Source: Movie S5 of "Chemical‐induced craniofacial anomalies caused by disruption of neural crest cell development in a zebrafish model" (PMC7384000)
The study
The authors expose wild-type zebrafish embryos (RIKEN WT) to 12 chemicals known to be teratogens in mammals, and examine head cartilage, eyes, otic vesicles, heart and the expression of neural crest genes.

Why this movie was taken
It belongs to a set with one movie per condition (E3 medium control, DMSO vehicle control and each chemical), used to examine heart form and movement. This embryo was treated with salicylic acid (SA; 400 µM is the exposure concentration given). Embryos were dechorionated and exposed from 4 hours post fertilization (hpf), with the solution replaced daily. The heart was examined at 72 hpf. For the set, embryos were embedded in 3% methylcellulose and recorded under a stereomicroscope in bright field. There is a single panel, and no fluorescent marker or stain is described. The zebrafish heart has one atrium and one ventricle; the authors measured their size at maximum diastole and counted beats in a 10-second window. Frame interval and scale are not given.

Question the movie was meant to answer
What are the shape, size and beating of the heart like in an embryo exposed to salicylic acid?

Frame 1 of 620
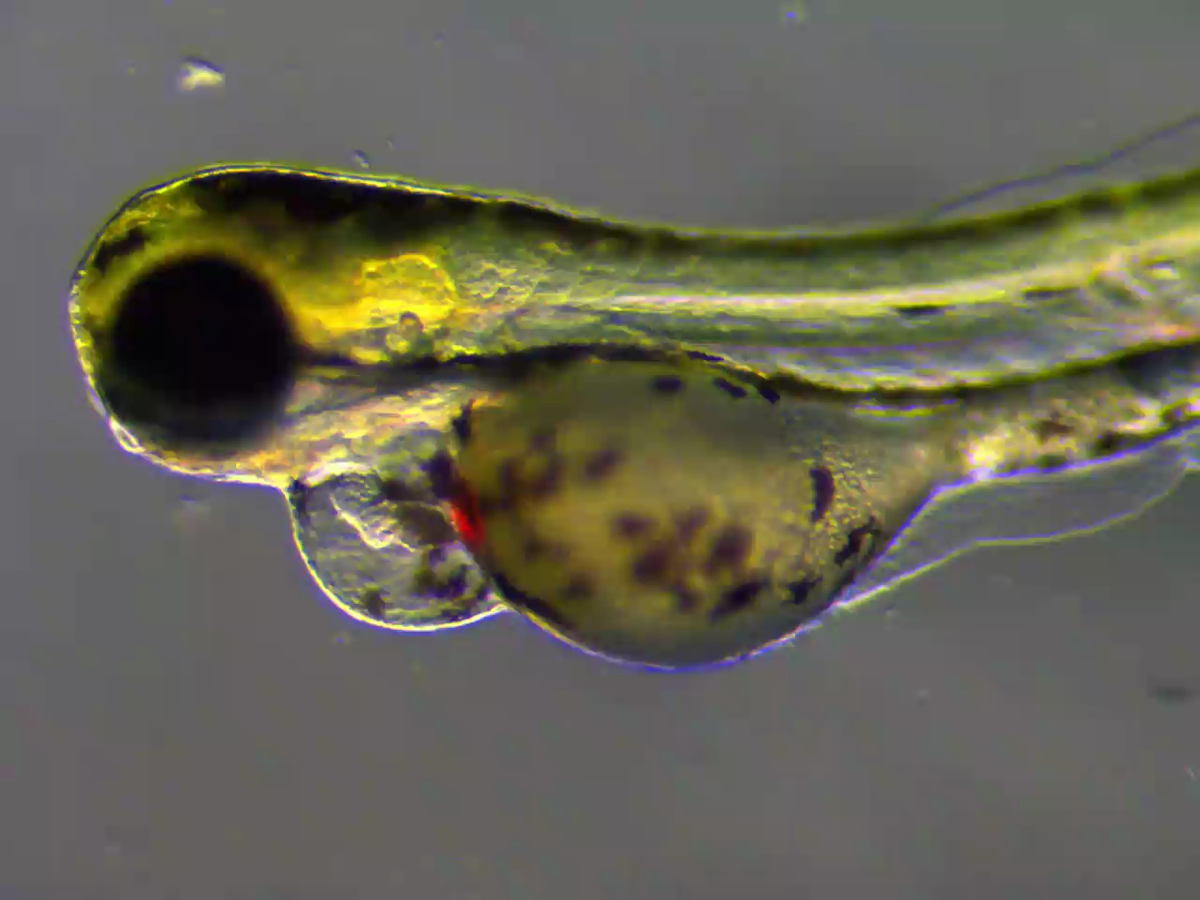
This embryo's heart sits in a pericardial cavity swollen with fluid: the thin pericardial wall balloons out beneath the head, in front of the yolk, leaving clear space around the heart. Such oedema usually means that fluid enters the cavity faster than it drains, through weak pumping, leaky vessels or poor osmotic control, and one frame cannot separate these.

By 72 hpf in normal zebrafish, venous blood crosses the yolk into a thin-walled atrium, passes the atrioventricular canal into a thicker ventricle, and leaves through the outflow tract toward the gill arches. Looping places the two chambers nearly side by side. Pacemaker cells at the inflow start each beat, so the atrium contracts before the ventricle.

Here, haemoglobin-rich blood collects where the heart meets the yolk, probably at the venous inflow or in the atrium. A narrow, refractile strand crossing the cavity toward the head is probably ventricular wall, which would suggest a stretched, poorly looped heart. The blunt lower head, with no obvious protruding jaw, fits delayed or impaired jaw growth.

The movie probes whether this salicylic acid-exposed heart fills, contracts in sequence and moves blood; its beating cannot be judged yet, and attributing defects to the drug needs the control embryos.

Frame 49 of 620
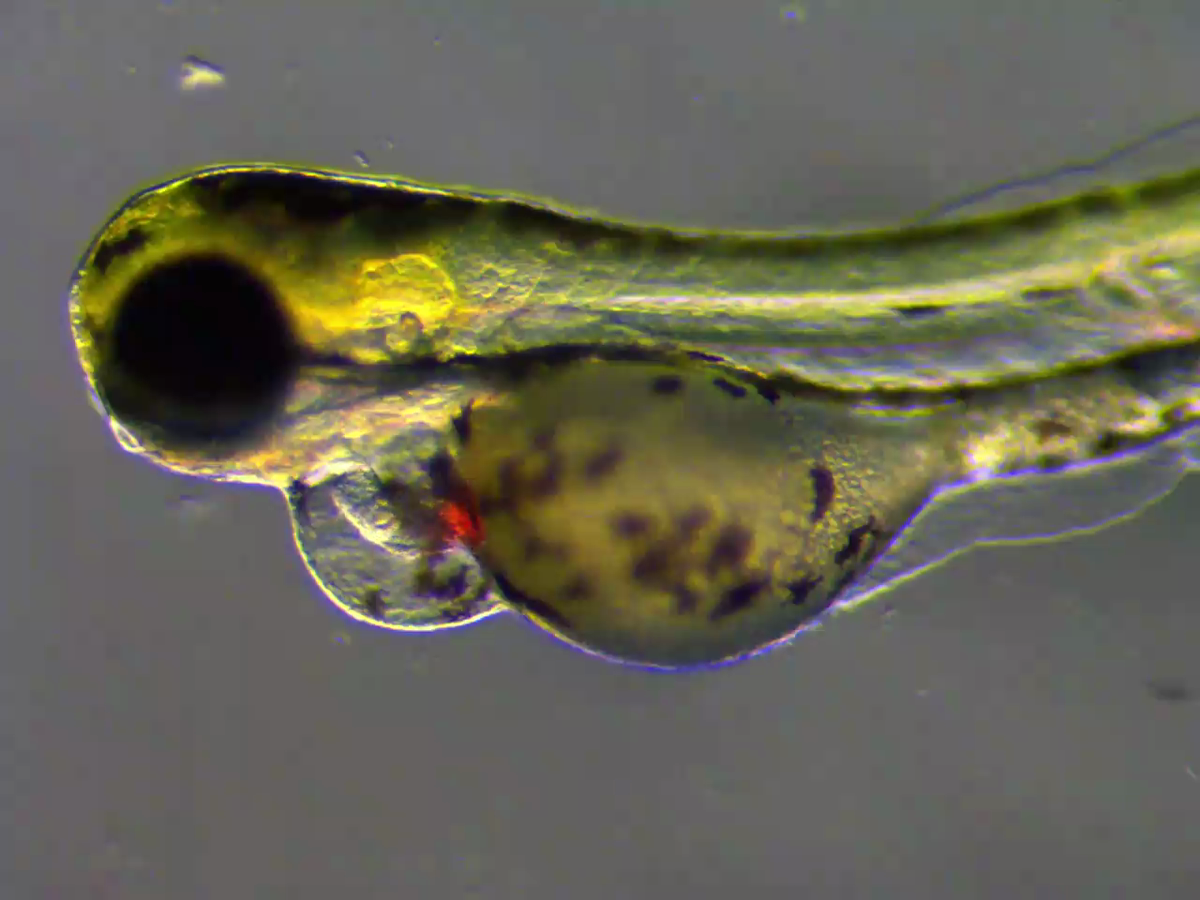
The heart is beating. The first frame caught the atrium contracted: the blood pool at the yolk border was narrow, and a small chamber with a fine curved wall lay between the pool and the refractile strand. The atrium then fills and the pool stays broad, until both shrink again near frame 35, stay small for about six frames and refill by the current frame. These contractions lie about 34 frames apart, but the recording holds one nearly unchanged image from about frame 11 to 25, so this is not a true cycle length.

The strand has two parts. The part nearer the yolk is pulled inward as the atrium contracts, so it is probably atrial wall or atrioventricular canal. The part nearer the head bows slightly outward at the same moment, as the outer wall of a ventricle receiving blood would. In the study's DMSO control the ventricle likewise fills as the atrium empties. Here no column of red cells is visible in the ventricle, so forward flow may be weak or poor in cells. The pericardium stays swollen and its outer wall barely moves. Without the frame interval, beat rate cannot be given.

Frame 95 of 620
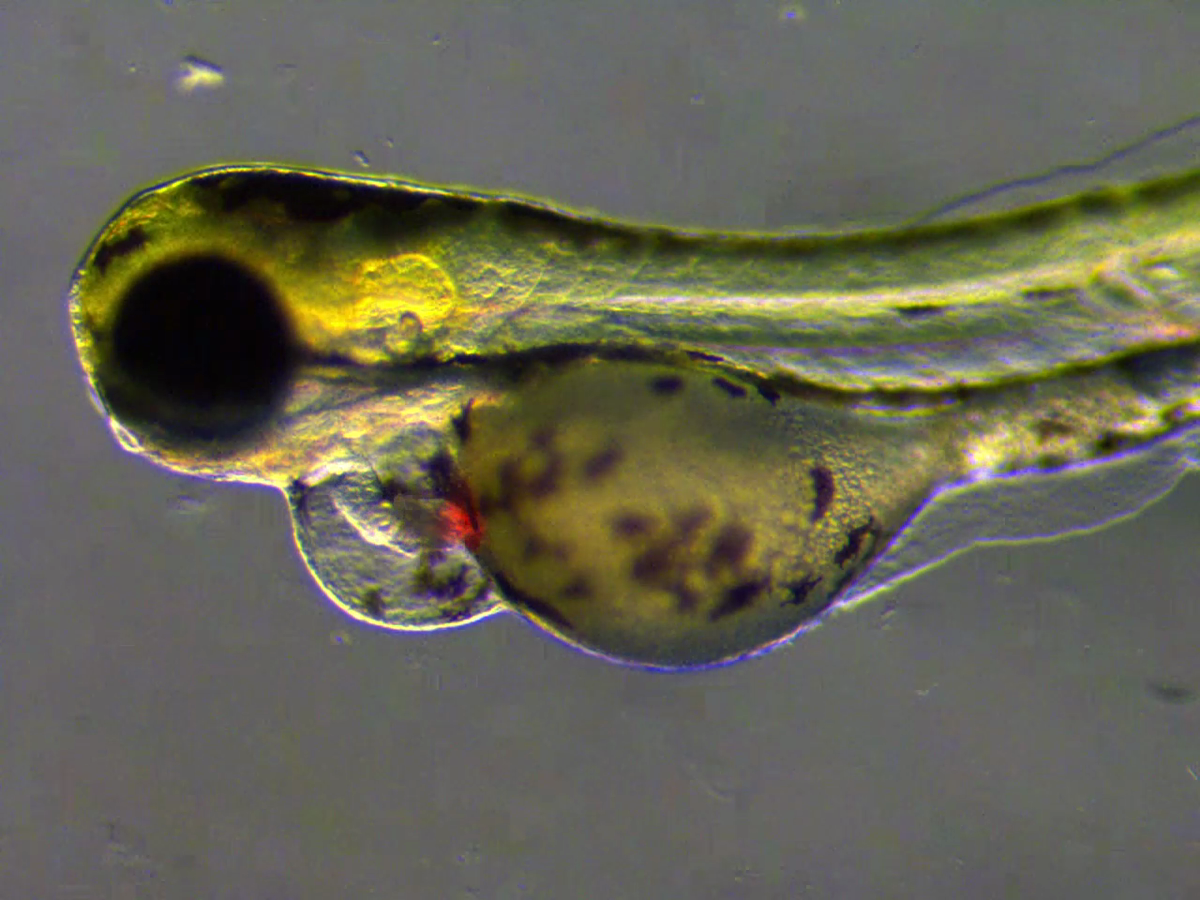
The heart completes two more atrial contractions, near frames 63 and 89. They lie about 26 frames apart, which gives a first reliable cycle length for the pacemaker.

Each contraction begins at the inflow. The blood pool at the yolk border narrows first and a fine line of atrial wall appears beside it, while the canal end of the heart is still relaxed. By the next captured image the rest of the atrium has shrunk, the canal end of the strand is drawn inward, and the ventricular part bows outward. This order fits a wave that starts at the inflow, where pacemaker cells lie in zebrafish, and sweeps blood toward the canal. The ventricular wall then moves inward to a slender arc, probably as the ventricle contracts, and later rounds into a textured bulge as it relaxes.

By the current frame the atrium is refilling, with the pool broad again, and the ventricle is probably starting to contract. No clear column of red cells crosses into it, so either few cells pass or some blood returns to the inflow. The oedema is unchanged.

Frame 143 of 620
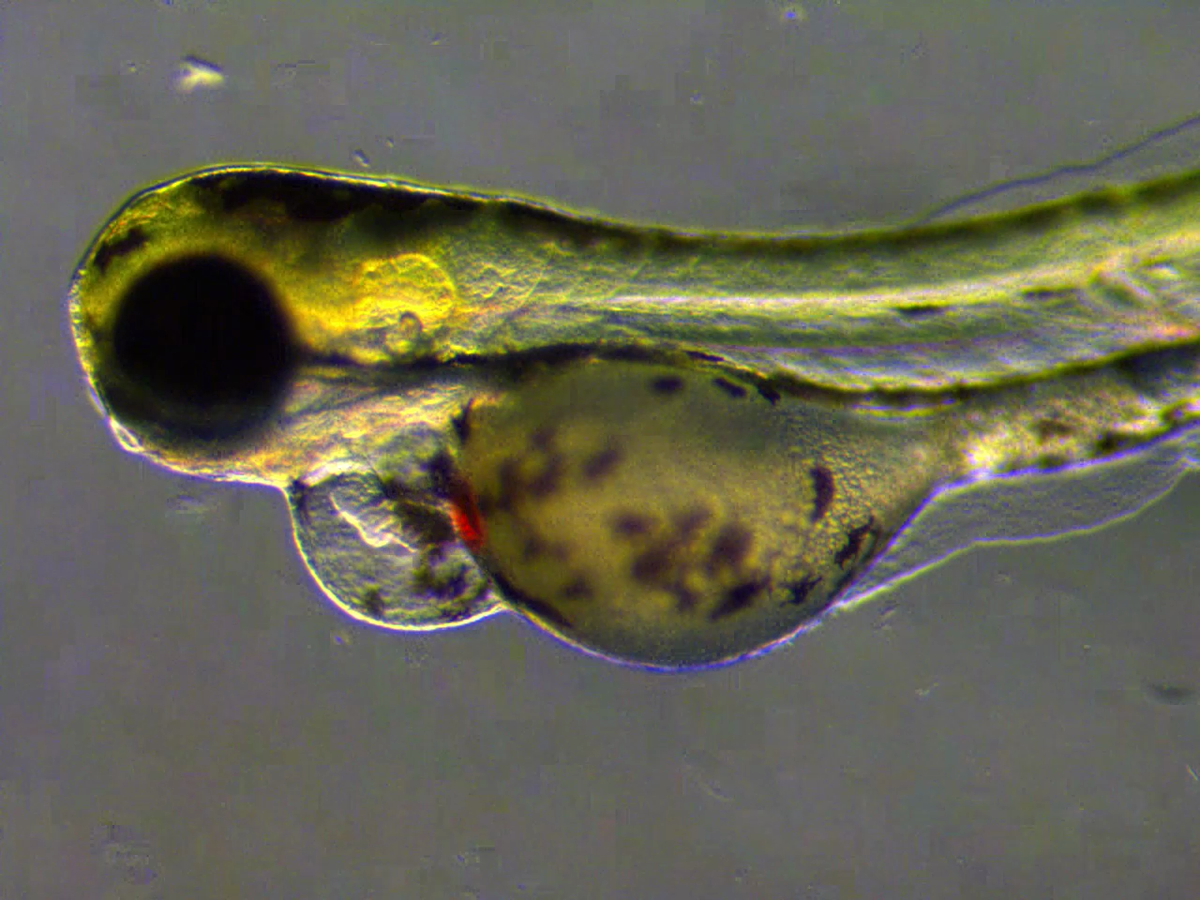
The heart completes two more cycles of about 26 frames, contracting its atrium near frame 115 and again in the current frame, where that chamber is at its smallest. Blood at the yolk border is a narrow band, and the chamber beside it has lost its haemoglobin haze and is outlined by a fine curved wall.

The pool had already narrowed one captured image earlier, while the canal end of the heart was still relaxed, so contraction again seems to start at the inflow. Now the canal end of the strand is drawn inward, giving the heart its kinked look, while the ventricle's outer wall bows slightly outward. Atrial emptying therefore coincides with a fuller ventricle, as expected if blood, or at least plasma, crosses the canal. Some of the outward movement could instead come from the atrium tugging on the ventricle.

The change is complete between two captured images. The recording refreshes only about every five frames, so contraction speed cannot be measured. Red cells still do not visibly fill the ventricle, and the swollen pericardium shows no change.

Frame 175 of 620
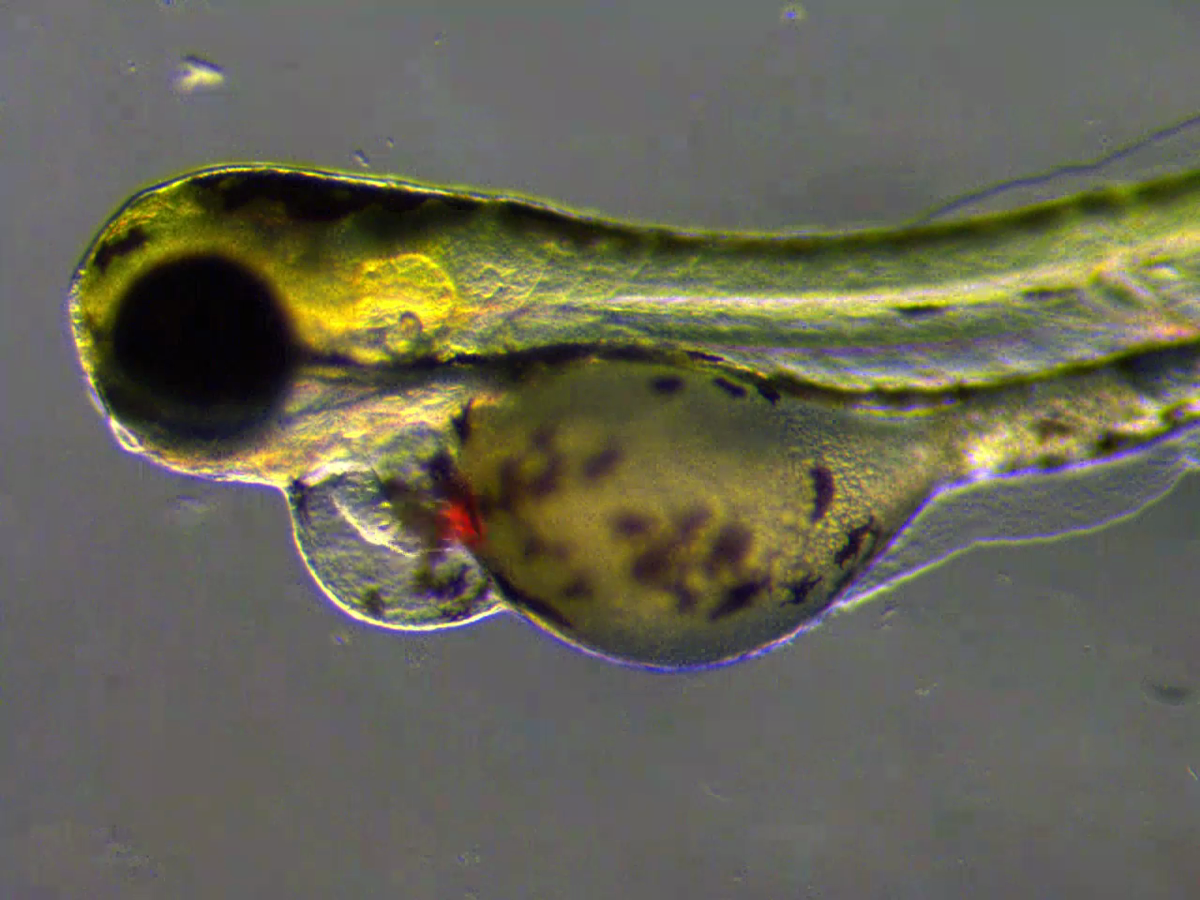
The heart completes one more beat, and this cycle separates the chambers well. The atrium starts contracted, then relaxes, and blood spreads from the yolk border toward the heart. As it refills, the ventricle's outer wall draws inward and the chamber becomes a smooth, slender arc, which is probably ventricular contraction. The ventricle then relaxes and rounds into a textured bulge. Next the blood pool narrows at the inflow while the rest of the heart is unchanged, and by the following image the whole atrium has shrunk, with its canal end drawn in. By the current frame the atrium is filling again and the ventricular wall is moving inward.

Each atrial contraction is therefore followed by one inward movement of the ventricular wall. That one-to-one order makes intact conduction across the atrioventricular canal likely, although a slightly prolonged delay could not be seen at this sampling. Red cells still do not visibly fill the ventricle, so rhythm looks better preserved than forward flow, which cannot be measured here. The oedema is unchanged.

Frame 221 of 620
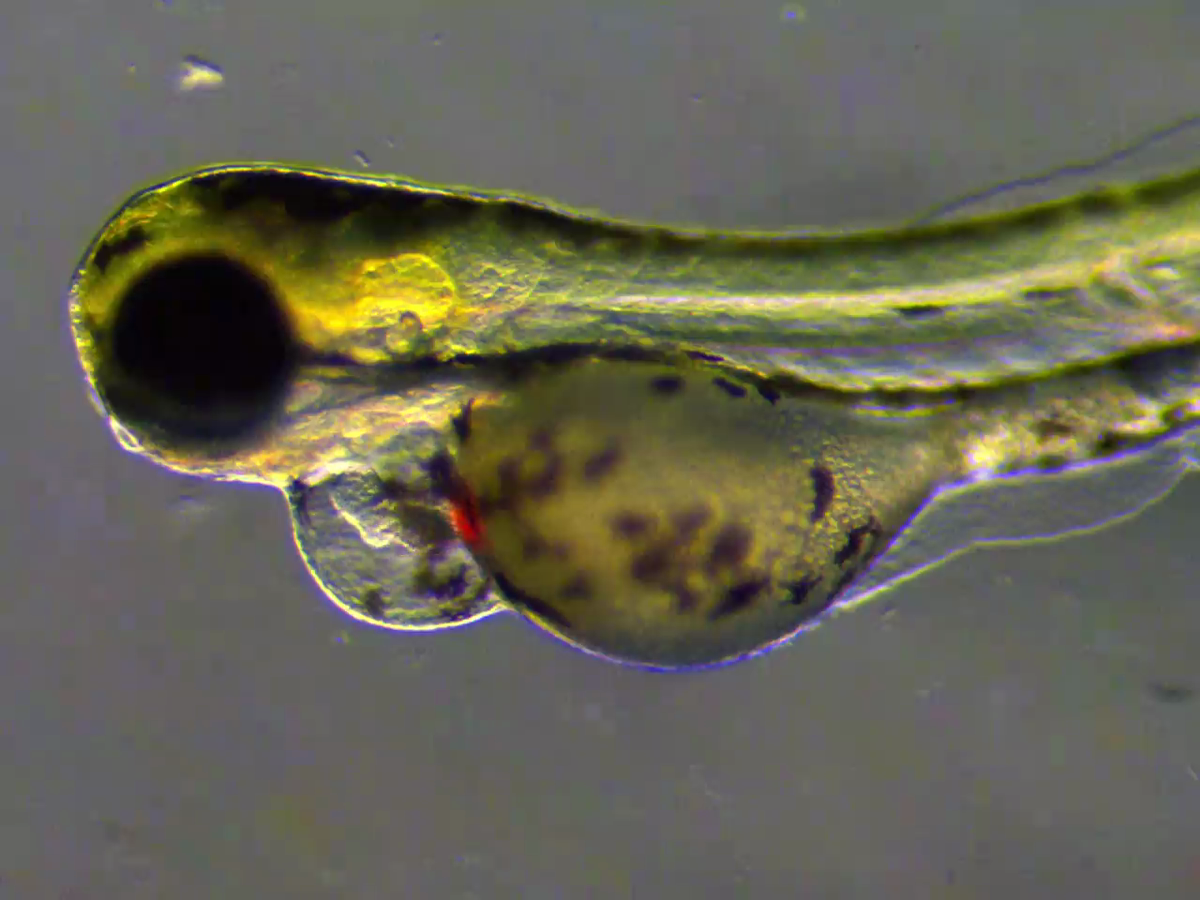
The heart contracts its atrium twice more, near frame 195 and again in the current frame, 26 frames later, so the rhythm holds steady.

In both beats the pool at the yolk border narrows before the canal end moves: the inflow side clears while a haemoglobin haze still fills the atrium up to the canal, and one captured image later that haze has gone too. A contraction sweeping from inflow to canal would empty the chamber in this order. As the atrium shrinks, the ventricle's outer wall bows outward, and between beats it draws in to a smooth arc before the chamber slowly rounds again. Filling driven by the atrium, then ventricular contraction, then relaxation is the most likely sequence.

Blood leaves the atrium, yet the ventricle shows no red cells at the moment it should receive them. In the DMSO and E3 control movies, a pulse of red cells appears in the ventricle at this point. Weak forward transfer or cell-poor blood would explain the difference, though the ventricle's bright wall may hide a few cells. The oedema is unchanged.

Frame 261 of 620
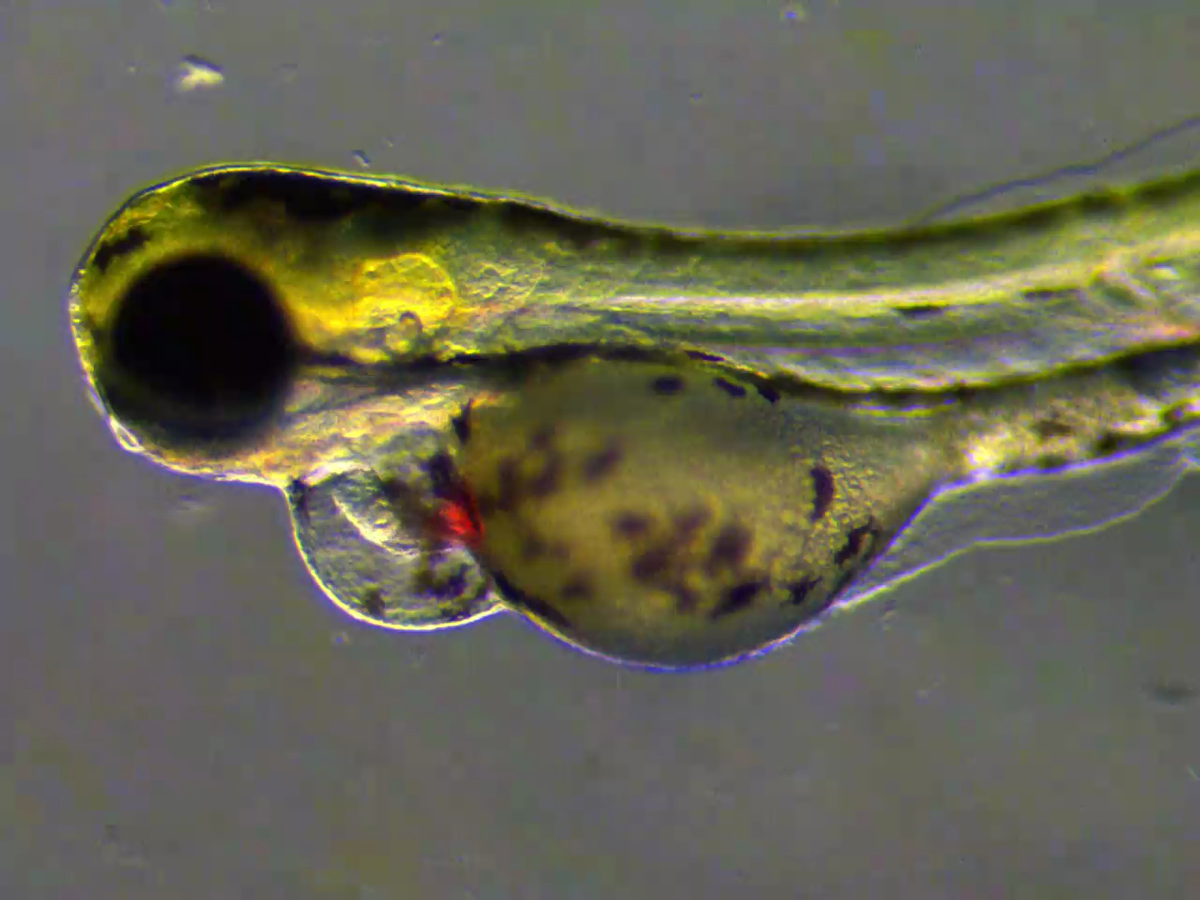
The heart completes another full beat, with the atrium contracting near frame 249, and by the current frame the chambers are in opposite states. The atrium is full again: red cells spread from the yolk border toward the heart and a haemoglobin haze fills the space between pool and ventricle. The ventricle is a smooth, slender arc with its outer wall drawn inward, probably contracted or just emptied.

This alternation is what a two-chambered pump needs, because the atrium can take in venous blood while the ventricle ejects. Before the atrial contraction the pool again narrowed first at the inflow while the heart beside the canal was still relaxed, so the contraction still seems to spread from the inflow. The sequence supports working conduction from atrium to ventricle.

The ventricular wall travels only a short distance, roughly one to two percent of the eye's width. This suggests a small stroke, although a side view of one wall cannot give volume. Red cells are still not distinct inside the ventricle, and the pericardial oedema is unchanged.

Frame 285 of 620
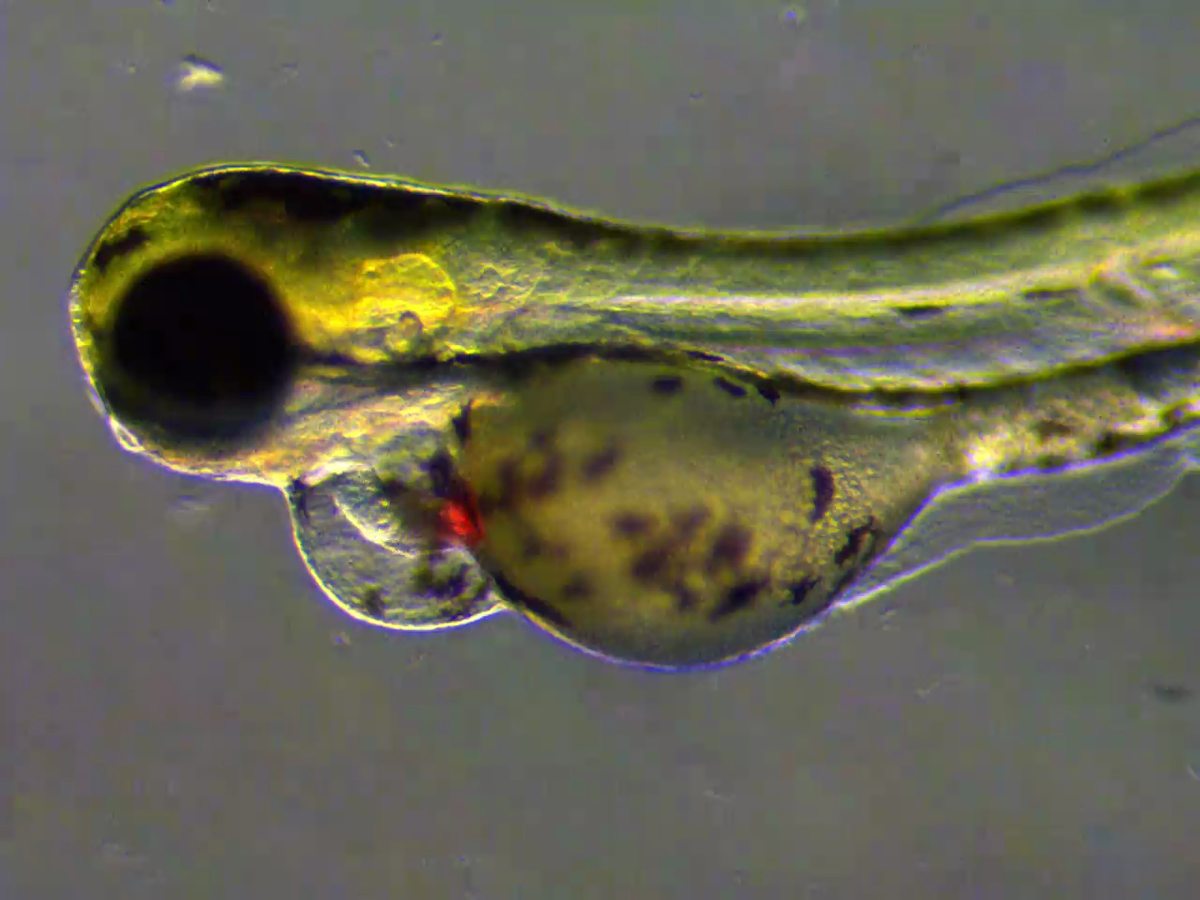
The heart completes almost one more cycle and is in nearly the same phase as 24 frames earlier, which fits the steady beat of about 26 frames: the atrium refilled, the ventricle a slender arc that is probably contracting.

The atrium contracted near frame 275 and stayed small for about eight frames. Its inflow narrowed first. Then the space beside the ventricle lost its haemoglobin haze and a fine curved outline, probably the atrial wall, closed around a smaller dark area.

As the heart side of the pool clears, the haemoglobin signal deepens on the yolk side of the border, and it fades there when the atrium refills. Each atrial contraction may therefore push some blood back toward the yolk veins as well as toward the canal. A pool squeezed or shifted toward the yolk would look similar, so backflow is likely but not shown. Such a leak would help explain why red cells gather at the inflow without visibly filling the ventricle. The oedema persists.

